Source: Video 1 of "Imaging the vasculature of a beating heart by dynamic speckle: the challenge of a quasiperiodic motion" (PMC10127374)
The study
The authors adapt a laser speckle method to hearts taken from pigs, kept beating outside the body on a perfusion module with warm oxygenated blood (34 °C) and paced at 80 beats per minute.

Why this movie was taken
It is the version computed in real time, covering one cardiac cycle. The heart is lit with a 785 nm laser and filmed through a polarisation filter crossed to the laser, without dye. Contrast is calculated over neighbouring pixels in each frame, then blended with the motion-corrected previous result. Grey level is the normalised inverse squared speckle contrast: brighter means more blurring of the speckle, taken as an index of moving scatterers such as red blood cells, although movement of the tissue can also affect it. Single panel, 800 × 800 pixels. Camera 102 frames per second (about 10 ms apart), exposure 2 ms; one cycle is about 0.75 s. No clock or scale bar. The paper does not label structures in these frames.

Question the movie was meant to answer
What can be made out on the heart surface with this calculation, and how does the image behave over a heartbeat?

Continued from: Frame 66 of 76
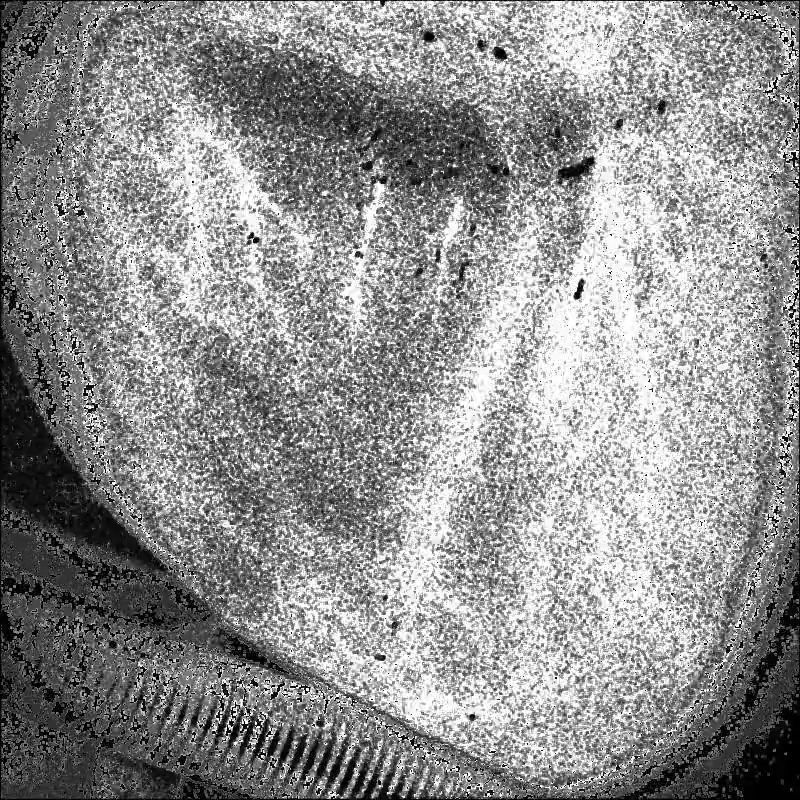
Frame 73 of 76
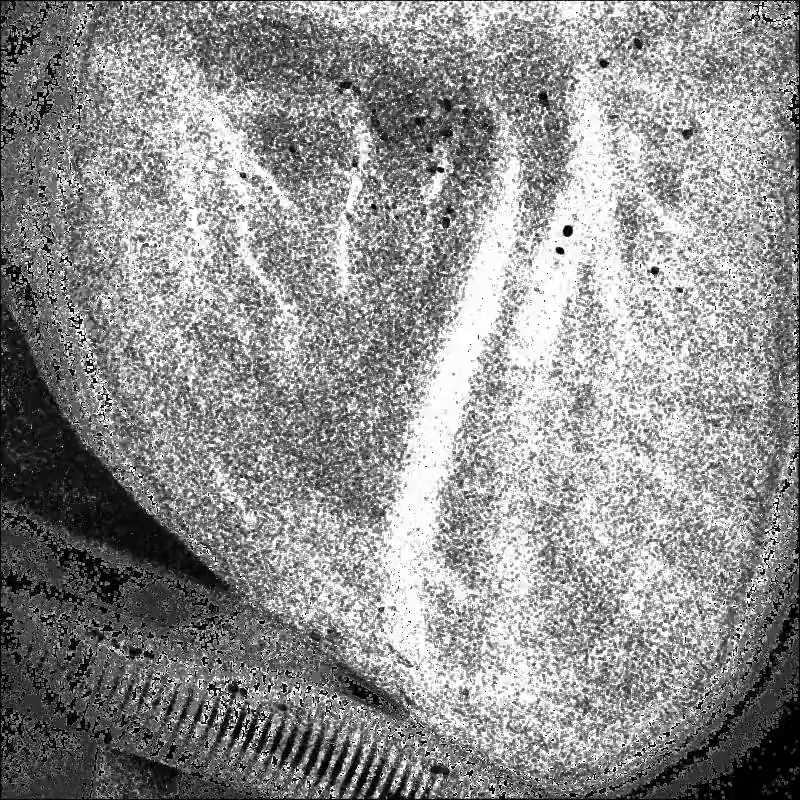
The ventricles are probably in early diastole, recoiling and refilling while coronary inflow recovers. Over these 70 ms the base recedes from the apex by about the long trunk's full width, whereas the apical surface moves roughly two-thirds as far, so the wall lengthens by a few per cent. After about 20 ms the sideways motion also reverses: the surface starts back toward the fork's flank while that flank's outline retreats by more than half the trunk's width, as untwisting or rolling back would produce. The opening drift was therefore more likely diastolic recoil than early contraction.

The long trunk goes from a diffuse band to a saturated, sharp-edged vessel within about 30-50 ms, its basal segment filling in last, and it stays so while the muscle beside the fine vessels gets no brighter overall. That fits red cells speeding up once relaxing muscle releases the intramural branches, and supports a coronary artery, though vessel identity is still inferred. The basal lag is more likely depth or fat than flow arriving backwards.

The branching trunk's limbs separate again as surrounding blur fades, so venous outflow still cannot be judged. The apical outer flank darkens for about 20 ms, then refills, probably a local lull in wall motion. The fork's twigs sharpen, then soften slightly, consistent with changing wall motion.

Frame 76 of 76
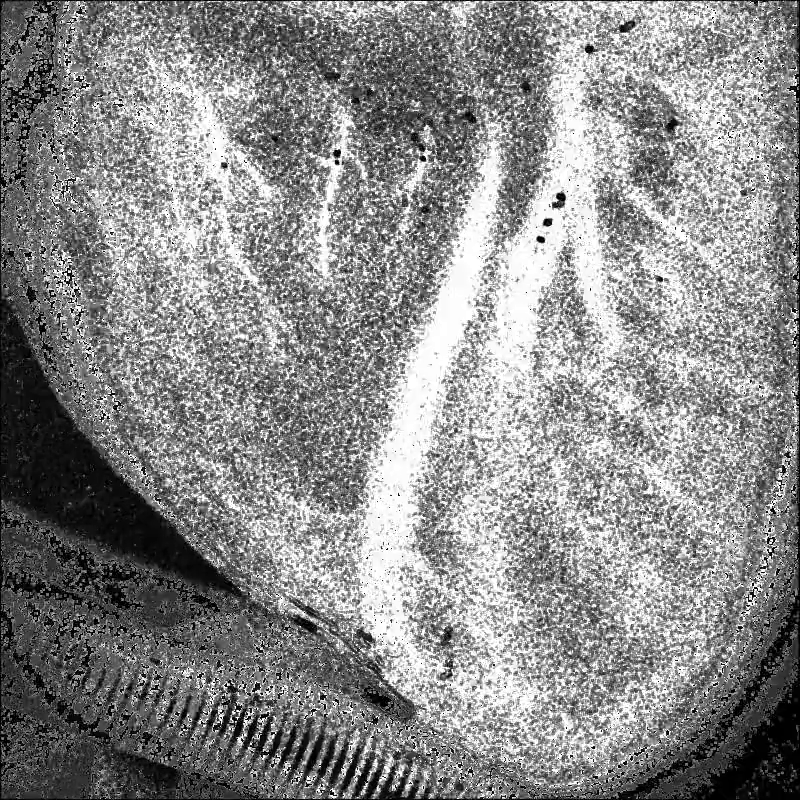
The ventricles are probably still relaxing, with the surface continuing its sideways swing back toward the fork's flank. Over these 30 ms basal and apical landmarks travel together, by about half the long trunk's width sideways and a quarter along it, so the distance between them hardly changes and the main lengthening seems to be over. The flank's outline retreats by about a quarter of that width, again opposite to the surface. This reverses the late-systolic displacement, as recoil and untwisting could do, though whole-heart tilt or rolling would look similar.

Most muscle on the branching-trunk side loses signal although the heart keeps moving, so displacement alone does not set this signal; less local deformation or slower microvascular flow could explain the fall. Against it, the branching trunk's second limb and the oblique branches re-emerge, with a small twig beside one fine vessel. They were probably perfused all along.

The long trunk stays saturated, consistent with sustained diastolic inflow if it is a coronary artery. With the wall again drifting and its vessels unmasking, the beat approaches its opening state, completing one cycle in which the long trunk's flow signal fell late in contraction and recovered during relaxation.

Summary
This isolated pig heart is fed through surface coronary vessels whose flow depends on how hard the wall squeezes their intramural branches. At the start (0-70 ms) the ventricles drift as the muscle signal falls, probably in diastolic recoil. From about 70 to 380 ms they stay mostly quiet, apart from a small shift and turn around 200-310 ms, and both trunks carry a strong moving-blood signal. From about 380-400 ms, clearly by 430 ms, the base descends faster than the apical surface follows, probably in systole; the wall shortens by close to a tenth along the branching-trunk side and less along the fine vessels. The branching trunk's signal dips first, around 450-500 ms, then its limbs recover. The long trunk frays, fades from about 490 ms and is almost at muscle level by about 560-580 ms. The base reverses at roughly 610 ms. After a brief diffuse band the long trunk returns abruptly at about 640-650 ms and is saturated and sharp-edged by about 680-700 ms, while the surface swings back. By 750 ms the heart is near its opening state. Phase is inferred, since there is no ECG or pressure trace.

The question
The movie answers this partly. It clearly shows what can be made out: without dye, two large trunks, a branching pattern and fine surface vessels stand out from muscle, best in the quiet spell (frame 18). Visibility varies over the beat. Fine twigs and oblique branches lose definition as wall deformation adds blurring (frame 46), the long trunk nearly disappears late in contraction (frames 57-62), and most of the opening pattern is back by frame 76. The paper's companion movie, computed differently, shows the same vessels and the same fading with less grain, so the fading is unlikely to be a product of real-time averaging. The movie cannot separate flow from tissue motion quantitatively, identify arteries and veins, or measure speed where signal saturates. One cycle also cannot show whether the pattern repeats.

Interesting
The long trunk fades late in contraction while the branching trunk's limbs stay bright, which could be an artery impeded beside a vein that keeps draining. In the companion movie the fading trunk shrinks to an axial streak, which fits red cells slowing first near its wall. The branching trunk's earlier dip is a caution: in a model of the coronary circulation, arteriolar flow partly reverses in early systole and veins have their own brief reversal each beat [PMC8919076], so either kind of vessel could dip. I am fairly confident in the difference, less so in the identities. Arterial indocyanine green would identify each vessel by filling order, and Doppler with ECG and ventricular pressure would test the timing.

The fine vessels beside the long trunk persist when it fades (frame 62). They may be veins, or right ventricular arteries, since right coronary flow is spread more evenly over the beat where intramyocardial pressure is lower [PMC8919076]. This is a guess. Anatomical tracing, then raising right ventricular pressure, would test it.

Muscle signal does not simply follow displacement: much of the branching-trunk side darkens by frame 76 while the heart still moves, and other regions change separately. Local strain or microvascular flow could set it. I am fairly sure of the mismatch, not the cause. Strain mapping plus brief perfusion arrest while beating continues could separate them.

